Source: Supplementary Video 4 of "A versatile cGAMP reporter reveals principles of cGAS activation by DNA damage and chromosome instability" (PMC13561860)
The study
The authors build a FRET reporter for cGAMP, the product made by the DNA sensor cGAS, and use it in single living cells to ask when genotoxic stress activates cGAS.

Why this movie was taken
To follow cGAS location and cGAMP in the same cells over time. Human MCF10A breast epithelial cells stably express the reporter and mScarlet3-cGAS. They are treated with 0.5 µM reversine, an MPS1 inhibitor that causes chromosome mis-segregation and micronuclei (small DNA bodies outside the main nucleus). Panels, left to right: DNA (SiR-DNA), cGAS, merge (DNA appears magenta; cGAS presumably green) and FRET in false colour. Reporter FRET rises when cGAMP binds; no colour scale is shown. Spinning-disk microscopy, 20x objective. The printed clock (h:m) runs from 00:00 to 45:40, about 20 min per frame; the methods say such imaging began 3 h after adding reversine. A scale bar is drawn, length not stated.

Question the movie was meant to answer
Where is cGAS over time in reversine-treated cells, and does the FRET signal change in relation to it?

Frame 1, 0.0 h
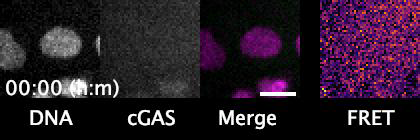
These MCF10A epithelial cells carry a DNA alarm that must ignore their own genome. cGAS binds double-stranded DNA and, once active, makes cGAMP, the messenger that switches on STING. In other work, intact nuclei keep cGAS quiet largely because nucleosomes hold it in an inactive state and the nuclear envelope shields the chromatin. Reversine tests that restraint: by blocking MPS1 it weakens the spindle checkpoint, so cells enter anaphase with misattached chromosomes, and laggards can form micronuclei whose fragile envelopes may rupture and admit cGAS. Whether cGAS that gathers there actually makes cGAMP is what the reporter can show in the same cell.

At the start, probably about 3 h into treatment, the central cell is in interphase, with a smooth oval nucleus, evenly spread chromatin and no micronucleus resolved beside it. Its mScarlet3-cGAS is barely above background and forms no focus, so no concentrated cGAS–DNA assembly is detectable. A neighbour below has brighter, more compact DNA with a faint cGAS haze over it; this could be mitotic or dying chromatin, and one frame cannot decide. FRET is too grainy to separate cells, and without a scale it serves only as a baseline: no cell stands out as producing cGAMP.

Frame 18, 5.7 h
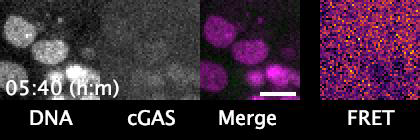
Two cells have divided, each letting cGAS reach its chromosomes without visibly triggering the alarm. At 1 h, two compact, parallel chromatin masses mark late anaphase or telophase, and both carry faint mScarlet3-cGAS; envelope breakdown probably gave cytosolic cGAS this access. By 2 h the daughters have rounded, decondensed nuclei with a weak cGAS haze. The lower daughter is the present central nucleus. The original central cell, now its right neighbour, follows: its nucleus condenses into a cGAS-coated plate at 3.0 h and splits into two coated masses at 3.3 h. The lower of these stays dense afterwards, while a smaller, dimmer DNA body sits beside the upper one.

Small DNA bodies appear in the space between the first pair of daughters at 1.3–1.7 h, as they move apart, and stay there to 5.7 h. That timing and place fit micronuclei from lagging chromosomes, the expected effect of reversine. None gathers a cGAS focus, so their envelopes are probably intact. A bright cGAS spot at the upper edge at 0.7 h lasts one frame and cannot be assigned.

FRET shows no sustained rise tied to either division, which fits nucleosome-bound cGAS staying inactive, though weak synthesis could hide in the noise.

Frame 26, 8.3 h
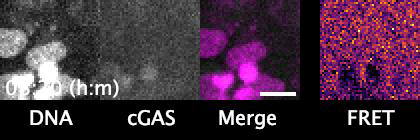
Some chromatin below the central nucleus stays tightly condensed and gathers cGAS without any sign of cGAMP. At least one of these intensely SiR-DNA-positive masses probably comes from the recent division of the right neighbour: its lower daughter never decondensed and drifted into this cluster by about 6 h. Reversine-treated cells lack a robust checkpoint arrest and normally leave mitosis quickly, so hours of condensation favour pyknotic chromatin in dying or dead cells. Weak mScarlet3-cGAS overlies the masses. It forms its clearest spot at about 6.3 h, fades, and is visible again at 8.3 h on two of them, including the one touching the central nucleus. A leaky envelope could admit it, although dead-cell autofluorescence could contribute.

FRET is lowest around these masses. That argues against local cGAMP build-up, but lost or cleaved reporter would look the same, so it is not proof that this cGAS is inactive.

The central nucleus bends from an oval into a notched shape as the masses press against or overlap it, yet its chromatin stays evenly spread. The small DNA bodies from the first division still gather no cGAS.

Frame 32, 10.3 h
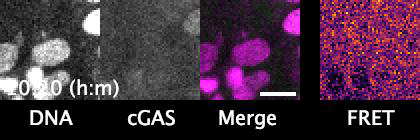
The central nucleus recovers from being squeezed without its cGAS alarm being visibly set off. As the condensed DNA mass pulls away between about 9 and 9.7 h, the notch smooths out and the nucleus becomes oval again. This supports reversible indentation or overlap by a neighbour, not lasting damage. In other cells, strong nuclear deformation can rupture the envelope and let cGAS in, but no cGAS focus appears here and the chromatin stays even.

The cGAS spot on that mass fades to a faint haze while its DNA stays compact. cGAS may be leaking out or being degraded as a dying cell breaks down, although focus drift or bleaching could contribute. FRET stays low over the masses.

Another intensely SiR-DNA-positive body moves in from the upper right after 9 h, carrying diffuse cGAS by 9.7–10.3 h. It could be condensed dying or mitotic chromatin. FRET neither rises nor clearly drops there, so its cGAS is not linked to detectable cGAMP. The small DNA bodies remain without cGAS foci.

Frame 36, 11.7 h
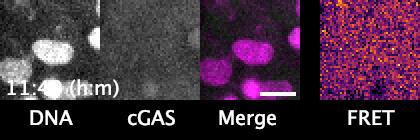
The central nucleus is changing its DNA state or packing without recruiting cGAS. Its SiR-DNA signal rises steadily while the nucleus to its left stays dim, so a field-wide staining change is unlikely. The nucleus does not shrink, keeps a smooth edge and by 11.7 h has only a shallow indentation, which argues against pyknosis. Chromatin may be starting to compact before mitosis, or DNA content may be growing through replication, but a shift in nuclear height or focus could look the same. No individual chromosomes are resolved, and neither cGAS nor FRET rises there.

The condensed masses below drift away, and the low-FRET patches travel with them. This ties low FRET to those bodies rather than to a fixed imaging artefact, but still cannot separate absent cGAMP from lost reporter. One mass rounds up and keeps a faint cGAS haze.

The compact body at upper right also persists with cGAS, now for over two hours, making ordinary reversine-shortened mitosis less likely.

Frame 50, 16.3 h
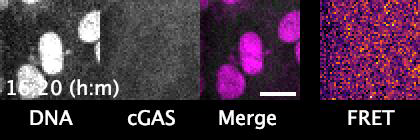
The central cell stays in interphase while its nucleus turns, and its cGAS remains quiet. The nucleus swings steadily through roughly a right angle between 11.7 and 16.3 h, probably driven by cytoskeletal forces or by the whole cell reorienting. It keeps a smooth oval outline, so the compaction suspected earlier was not imminent mitosis. Its SiR-DNA signal becomes brighter overall, which could reflect replication. However, the left neighbour now brightens too, weakening my earlier argument against a general staining change.

One of the small DNA bodies present since the first division stays close above the turning nucleus, touches its margin from about 15 to 16 h and sits just beside it by 16.3 h. Although contact briefly hides it, this continuity favours a micronucleus made in that division over passing debris. The left neighbour, followed back to the sister daughter, has moved away from it, so the central cell is the likelier owner. It gathers no cGAS, as expected if its envelope is intact.

The condensed mass below leaves view, taking its cGAS haze and low-FRET patch with it. The compact body at right loses detectable cGAS by 13.3 h while DNA remains, though the field edge cuts it off. FRET shows no rise around the central nucleus.

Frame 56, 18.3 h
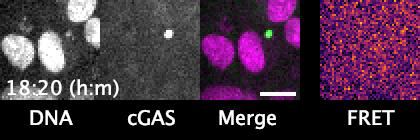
The small DNA body beside the central nucleus has abruptly become accessible to cGAS, most likely because its envelope ruptured. It carries no cGAS at 16.7 h, but a bright mScarlet3-cGAS focus sits on it at 17.0 h and persists through 18.3 h. This jump within one 20-min interval fits sudden loss of the barrier, followed by cytosolic cGAS binding and concentrating on the exposed DNA. The body can be followed, apart from its contact with the nuclear margin, back to the division at about 1 h, so a micronucleus probably stayed intact for some 16 h before failing. The central cell or its sister to the left would then be the owner, and the body lies on the far side of the central nucleus from that sister. Its DNA stays visible, so it is not rapidly destroyed, and the main nuclei gain no cGAS, so the breach appears confined to this body.

FRET shows no sustained rise around the focus or the central nucleus over the next 80 min. cGAS recruitment therefore is not followed by detectable cGAMP here so far. In other work, nucleosomes restrain cGAS even on exposed chromatin, which probably contributes, but weak or delayed synthesis could hide in the noise.

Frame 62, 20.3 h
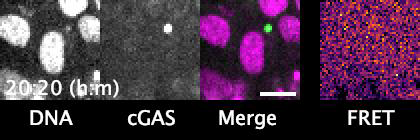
Exposed micronuclear DNA is holding its cGAS as a stable assembly rather than catching it briefly. The mScarlet3-cGAS focus stays compact and bright on the body in every frame, now more than three hours after it first appeared, while the DNA beneath remains visible. Persistence fits a breach that is not effectively resealed, with cGAS kept in place by binding to chromatin. Individual molecules may still exchange, which this movie cannot show. The body stays near the upper end of the central nucleus as the left neighbour drifts away. That neighbour is probably the sister from the first division, the only other cell likely to have inherited this body, so the central cell is now the favoured owner.

FRET still shows no sustained rise around the focus or nearby nuclei. Over this longer wait, a short delay becomes a weaker explanation, favouring inactive or only weakly active cGAS.

Low FRET develops at the lower edge from about 19.7 h as compact DNA fragments and a faint cGAS haze enter nearby. This may be another dying cell, with lost reporter as a possible cause.

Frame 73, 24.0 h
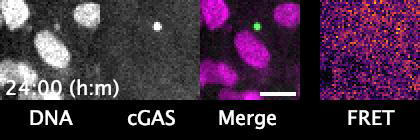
The ruptured micronucleus keeps its cGAS assembly for a seventh hour, still without a detectable cGAMP response. The mScarlet3-cGAS focus neither spreads nor splits, and a weak DNA signal persists beneath it, so its chromatin remains available for binding and is not being rapidly degraded. FRET shows no sustained rise around the focus or central nucleus. A long delay is now a poorer explanation than restrained or very weak cGAS activity, although cGAMP below the reporter's detection limit remains possible.

The central nucleus gradually tilts, and the focus shifts with its upper end while the nucleus above leaves view and the right neighbour moves away. This shared movement strengthens the case that the micronucleus belongs to the central cell, but no cell boundary confirms it. The main nucleus itself stays smooth and cGAS-poor.

Below, condensed DNA becomes prominent by 21.7 h and low FRET spreads nearby, without a distinct cGAS focus. Reporter loss in dying cells probably explains this, though the two areas overlap only roughly.

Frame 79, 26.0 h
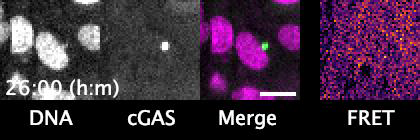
The ruptured micronucleus changes place along the central nucleus while keeping its cGAS assembly, nine hours after recruitment. The mScarlet3-cGAS focus passes from beyond the nucleus's upper end to its right margin, yet stays compact; its weak DNA signal persists until the nuclear edge partly obscures it at 26.0 h. The view follows the central nucleus, and over the same interval the left and right neighbours shift in the same direction by similar amounts. The simplest reading is that the central nucleus slides past its surroundings, micronucleus included, as cells stream or as the nucleus moves within its cytoplasm. Because both neighbours share this motion, it does not identify an owner, and contact at the margin may be overlap.

A fainter DNA body follows the left neighbour without gathering cGAS. If it is a micronucleus, its envelope is probably intact, so accessibility differs between bodies.

FRET still shows no sustained rise around the focus or nearby nuclei, consistent with restrained or very weak cGAS. Low FRET shrinks to small shifting patches below as the large, dim nucleus there moves away, only roughly matching the compact DNA body left behind.

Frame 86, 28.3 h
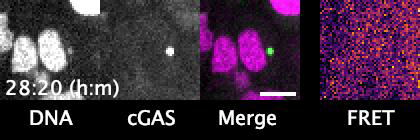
The ruptured micronucleus still holds its cGAS more than eleven hours after recruitment, and its movement favours the central cell as owner. Between 26.7 and 27.7 h it separates from the nuclear margin, uncovering the weak SiR-DNA signal beneath the compact mScarlet3-cGAS focus, so the margin contact was reversible and probably just overlap. Exposed chromatin is therefore still present to bind cGAS.

The right neighbour at first shifts the same way relative to the central nucleus, but then continues out of view while the micronucleus stops and drifts back slightly. Staying within reach of the central nucleus as neighbours pass is expected of a body inside the same cell, though without cell boundaries ownership remains open. The central nucleus turns more upright and gains no cGAS.

FRET shows no sustained rise around the focus, still pointing to restrained or very weak cGAS. The low-FRET patches below become indistinct by 28.3 h although a dim DNA body persists and moves up between the nuclei, weakening my link between that body and reporter loss.

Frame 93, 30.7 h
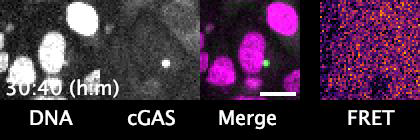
The ruptured micronucleus keeps its cGAS for nearly fourteen hours and now stays with the central nucleus, still without detectable cGAMP. The compact mScarlet3-cGAS focus slides slightly down the nuclear margin, touching it at 29.3 and 30.7 h but separating between, so there is no lasting merger. Staying close while neighbours move favours the central cell as owner. The incoming upper-right cell has more diffuse cGAS, and the focus lies outside the apparent edge of that haze, making this cell an unlikely owner. FRET shows no sustained rise around the focus.

A second small DNA body, near the left edge, already carries weaker cGAS at 28.7 h and keeps it throughout. It could be another breached micronucleus or a dying-cell fragment. FRET is low there, but it is low along that whole edge, so this says little about the body itself.

The DNA body below the central nucleus brightens and gains a faint cGAS haze as low FRET returns nearby. This partly restores the link to reporter loss that I had weakened, although the overlap remains imperfect.

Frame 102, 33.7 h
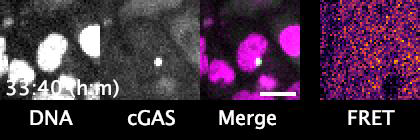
The ruptured micronucleus keeps roaming around the central nucleus with its cGAS assembly intact, now almost 17 hours after recruitment. It drifts off the nuclear margin by 31.3 h, where a weak SiR-DNA spot still lies beneath the mScarlet3-cGAS focus. It then returns, reaches the nucleus's lower tip at 32.7 h and overlaps its right side from 33.3 h. Cytoskeletal forces or nuclear turning probably move it. A shallow notch beside the focus at 33.7 h suggests that it may press on the nucleus, but cGAS does not spread into the main chromatin, so there is no sign of fusion or of a second breach. The upper-right cell moves away without the micronucleus, further favouring the central cell as owner.

FRET shows no sustained rise there, still fitting restrained or very weak cGAS.

The DNA body below moves right, and its cGAS haze and low-FRET patch travel with it. This strengthens their link and fits reporter loss in a dying cell.

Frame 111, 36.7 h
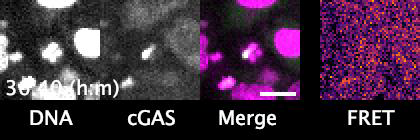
The central cell enters mitosis and brings its ruptured micronucleus into the chromosome mass, the strongest evidence yet that it owns it. Its interphase nucleus at 34.7 h becomes small, irregular condensed chromatin by 35.3 h, with faint mScarlet3-cGAS over it, probably because envelope breakdown opens it to cytosolic cGAS. The old focus stays far brighter, so its DNA holds much more cGAS than the newly exposed chromosomes. By 36.7 h it is an elongated patch along one side of the cleft mass, from chromatin spreading, cGAS gain on adjacent chromosomes or anaphase starting. Small DNA pieces above the mass at 35.3–35.7 h, without cGAS foci, may be misaligned chromosomes or another micronucleus.

The left neighbour also divides: a chromosome ring with weak cGAS at 36.0 h is replaced by two separated masses at 36.7 h, probably anaphase. The lower mass carries much brighter cGAS, an unexplained asymmetry.

FRET shows no sustained rise in either cell. Known mitotic restraint, through nucleosome binding and phosphorylation, probably contributes.

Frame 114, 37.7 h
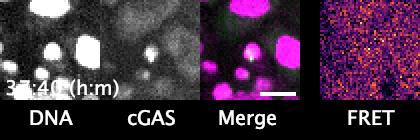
The central cell's chromatin reorganises after its brief mitosis, apparently unequally, and most of the cGAS stays with the larger product. The mass is compact at 37.0 h; at 37.3 h a smaller, dimmer DNA body appears just below, carrying faint mScarlet3-cGAS, and both are rounded by 37.7 h. The larger mass does not shrink as the smaller appears, so the latter may be a daughter coming into focus; a large micronucleus is also possible, and such smooth, dense bodies could mean mitotic death. The bright cGAS shrinks to a tip at the larger mass's edge within a broader haze, so the old micronuclear chromatin probably stayed attached or was partly incorporated.

In the left neighbour, the lower chromatin mass loses most of its bright cGAS as it rounds into a likely daughter nucleus, so that enrichment was transient, perhaps released or diluted during nuclear reassembly.

FRET now stands above its surroundings over the central cell in every frame from 37.0 to 37.7 h, and not over its neighbours. The excess is small but repeated, which fits cGAMP production starting at mitotic exit. In other work, CDK1 phosphorylation silences cGAS in mitosis and is removed at exit (PMC7186227). Rounding of the cell could also contribute. The low-FRET patch still follows the dim DNA body below.

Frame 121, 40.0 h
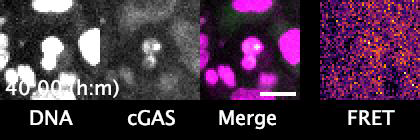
The central cell is rebuilding nuclei after its unequal mitosis, keeping both DNA products together, and its FRET stays raised. The smaller body meets the larger by 38.0 h and they stay joined as a two-lobed pair, turning slightly, while the pair enlarges and keeps smooth edges. That fits chromatin decondensing inside re-formed envelopes and weakens the mitotic-death option. Their lasting contact suggests failed cytokinesis or a lobed nucleus, but no cell boundary excludes closely apposed daughters. The left neighbour's daughters also come to lie together.

Both lobes hold more diffuse mScarlet3-cGAS than nearby interphase nuclei, and the amount detected grows by about a third from 38.0 to 40.0 h, through nuclear import, fresh binding or a shift in focus. The bright focus shifts from the larger lobe's tip to its right side, within the DNA outline, so the old micronuclear chromatin has probably been incorporated as a compact domain, although overlap is possible.

FRET over this cell exceeds its surroundings in every frame from 38.0 to 40.0 h, while the left neighbour, which divided at the same time, shows no comparable change. That makes division alone a poorer explanation and cGAMP production more credible, though thick, compact nuclei could still bias the signal.

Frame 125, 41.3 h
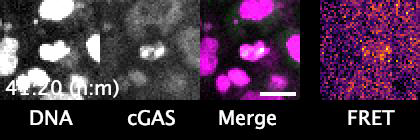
The central cell's nuclear pair abruptly turns, and its FRET rise continues while its total cGAS stays level. Through 41.0 h the two lobes stay joined and smooth, with the old focus fixed in the larger one. By 41.3 h, within one interval, the pair lies sideways, its DNA outline is about a fifth smaller and irregular, and mScarlet3-cGAS is bright in both lobes. The summed cGAS does not increase, so the brighter lobes reflect concentration or a new viewing angle rather than more cGAS entering. Rotation or squeezing of the pair is the simplest cause; a small envelope breach or the start of cell death cannot be excluded from one frame. A new mitosis only about four hours after the last is unlikely.

FRET over this cell dips to the level of its neighbours at 40.7 h but is otherwise above its surroundings from 40.3 to 41.3 h, when a small cluster stands out around the DNA. This continues the rise seen since mitotic exit, and favours real cGAMP production, although rounding or thickening of the cell could also alter the signal. The low-FRET patch at lower right shows no such rise.

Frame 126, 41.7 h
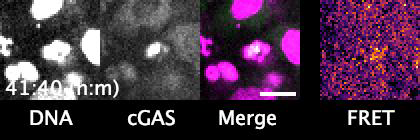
The central cell reaches its strongest FRET of the movie so far while its chromatin and cGAS rearrange, which makes cGAMP production more credible. The raised FRET is concentrated over this DNA and absent over the lower neighbours, far outside the scatter elsewhere, so random grain is a poor explanation. Cell rounding or dying could still contribute.

The DNA regains most of the area lost at 41.3 h, so that narrowing was not the start of a progressive collapse. The nucleus becomes broader and rounder, with a small gap inside, as if the two lobes were folding against each other. Meanwhile mScarlet3-cGAS goes from bright spots in both lobes to one dominant patch with a fainter shoulder, and its detected total falls modestly. The lobes may have rotated over each other, or cGAS may have left one of them; the strongest binding probably remains on the old micronuclear chromatin. The ring-like form could suggest mitosis, but so soon after the last one a folded nucleus is likelier.

The textured nucleus at the left edge is replaced by small, ragged DNA, perhaps chromosomes condensing for mitosis, but the field edge cuts it off. No bright cGAS is visible there.

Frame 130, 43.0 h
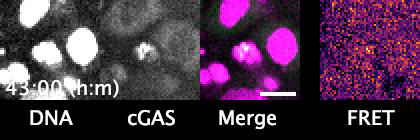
The central cell now holds its cGAS in a persistent, branched pattern within a re-expanded, bean-shaped nucleus, as its FRET falls back from its peak. The dominant mScarlet3-cGAS patch gives way to an arc at 42.0 h and then a short branched cluster that lasts to 43.0 h. cGAS has probably spread along chromatin folds, or a folded nucleus has turned to reveal them; its detected total does not rise, so redistribution or viewing angle is likelier than fresh entry. The gap in the DNA closes and the outline smooths, and by 42.0 h the nucleus covers at least the area it had before turning. The lobes have therefore probably folded together or partly merged. Recovery of size, with no fragmentation, argues against pyknosis and mitosis, though damage to the envelope cannot be judged.

The tight FRET cluster weakens after 41.7 h but does not vanish: a smaller excess remains over this DNA at 42.0–43.0 h, not always separable from the grain. Declining cGAMP synthesis, cGAMP loss, or a flatter cell would each fit. Low FRET persists near the dim DNA body at lower right.

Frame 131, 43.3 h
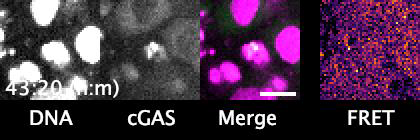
The central cell keeps its cGAS bound to one part of its folded nucleus, while its FRET drops to the level of its neighbours for this frame. Its bean-shaped DNA keeps its size, and the branched mScarlet3-cGAS cluster becomes only slightly tighter, with a bright patch and a dimmer shoulder; a small turn of the nucleus could explain this. The neighbouring nuclei shift almost together relative to it, so the movement reveals no individual cell migration. FRET shows no cluster over this DNA: the few bright points to its left do not overlie it. A similar one-frame dip came at 40.7 h, so this alone does not show that cGAMP production has ended, but the signal is weaker than at 41.3–41.7 h.

The shift exposes several small, separate DNA bodies at the left edge, without bright cGAS. If they belong to the ragged DNA I tentatively called mitotic at 41.7 h, a failed division leaving many micronuclei and nuclear fragmentation in a dying cell both fit. The low FRET beside them does not decide, because that edge was already dim for many hours. The two-lobed nucleus below holds only faint, diffuse cGAS, mainly in its larger lobe, so access or retention differs between cells.

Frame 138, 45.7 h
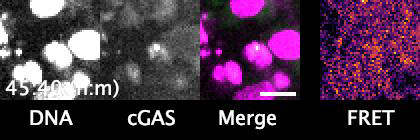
The central cell's cGAS draws back from the branched pattern toward a single small focus late in this interval, while a modest, interrupted FRET excess returns. The branches stay visible to about 45.0 h; by 45.7 h they fade to a haze while one mScarlet3-cGAS point remains. cGAS may be leaving the more weakly bound chromatin, though a turning nucleus or focus drift could contribute. The dark pit in the DNA fills and its outline smooths, but the nucleus neither divides, shrinks nor fragments. That fits an interphase nucleus with fused or folded lobes better than mitosis or pyknosis, although its long-term survival is unknown.

FRET over this DNA is above its surroundings at 43.7–44.0 h, level with them at 44.3–44.7 h and raised again from 45.0 to 45.7 h, even as cGAS contracts. Weak or intermittent cGAMP production is therefore possible after the 41.7 h peak, with grain hiding the details.

The right neighbour turns until it touches this nucleus without gaining a cGAS focus. The DNA bodies at the left remain separate, without bright cGAS, so fragmentation or multiple micronuclei are both possible there. Overall, cGAS recruitment preceded the clear FRET change by about 20 h, and that change followed mitosis.

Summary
CGAS is a DNA sensor that makes cGAMP when active; nuclear envelopes and nucleosomes normally keep it from responding to the cell's own DNA. Reversine weakens the spindle checkpoint, so mis-segregated chromosomes can form micronuclei. Interphase nuclei here mostly stayed poor in cGAS, while dividing chromatin (1 h and 3.0–3.3 h) and condensed, probably dying masses carried faint signal. Small DNA bodies appeared between the daughters of the first division at 1.3–1.7 h. One stayed near the central daughter, lacked cGAS until 16.7 h, then gained a bright focus at 17.0 h, probably because its envelope ruptured. The focus persisted about 18 h beside the nucleus. At 35.3–36.7 h the central cell, its likely owner, entered mitosis and the focus joined the chromosome mass. The cell rebuilt a two-lobed nuclear pair holding cGAS (38–41 h), which turned and narrowed for one frame at 41.3 h, then regained its size as a folded, bean-shaped nucleus. Its cGAS became branched, then drew back to one point by 45.7 h.

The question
CGAS concentrated on one probable ruptured micronucleus from 17.0 h, then on mitotic chromatin (35.3–36.7 h) and the resulting nuclei (to 45.7 h). FRET showed no sustained rise through the micronuclear phase, so strong cGAS recruitment alone did not bring detectable cGAMP. After mitosis FRET did change: it stood above its surroundings over the central cell in nearly every frame from 37.0 to 42.0 h, peaked at 41.7 h, and then fell to a smaller, interrupted excess. The left neighbour, dividing at the same time, showed no comparable rise. The order, micronucleus rupture, mitosis, then FRET, suggests that activation waited for passage through mitosis. One cell, no colour scale, no cell outlines and no cGAMP-blind reporter mean that thickness or rounding of the cell cannot be fully excluded.

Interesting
First, FRET rose about 20 h after cGAS recruitment and only after mitosis. In other work CDK1 phosphorylation silences cGAS in mitosis and is removed at exit (PMC7186227), yet another reporter system found no STING activation in the interphase after cGAS captured micronuclei in mitosis (PMC10837050). I am fairly sure of the localised rise, less sure that it is cGAMP. Many cells aligned to mitosis, with a cGAMP-blind reporter and catalytically dead cGAS, would test this.

Second, the cGAS focus survived mitosis as the brightest chromatin domain (35.3–40.0 h). Ruptured micronuclear chromatin may carry altered binding properties into the next nucleus. I am fairly sure of the persistence, less sure of the incorporation. Photoconverting micronuclear histones and measuring cGAS exchange by FRAP would help.

Third, the left neighbour's separated chromatin masses differed in cGAS at 36.7 h, and the bright one dimmed by 37.3 h. Envelope reassembly may differ between daughters. Confidence is low, with focus an alternative; faster three-dimensional imaging with lamin and BAF markers would help.

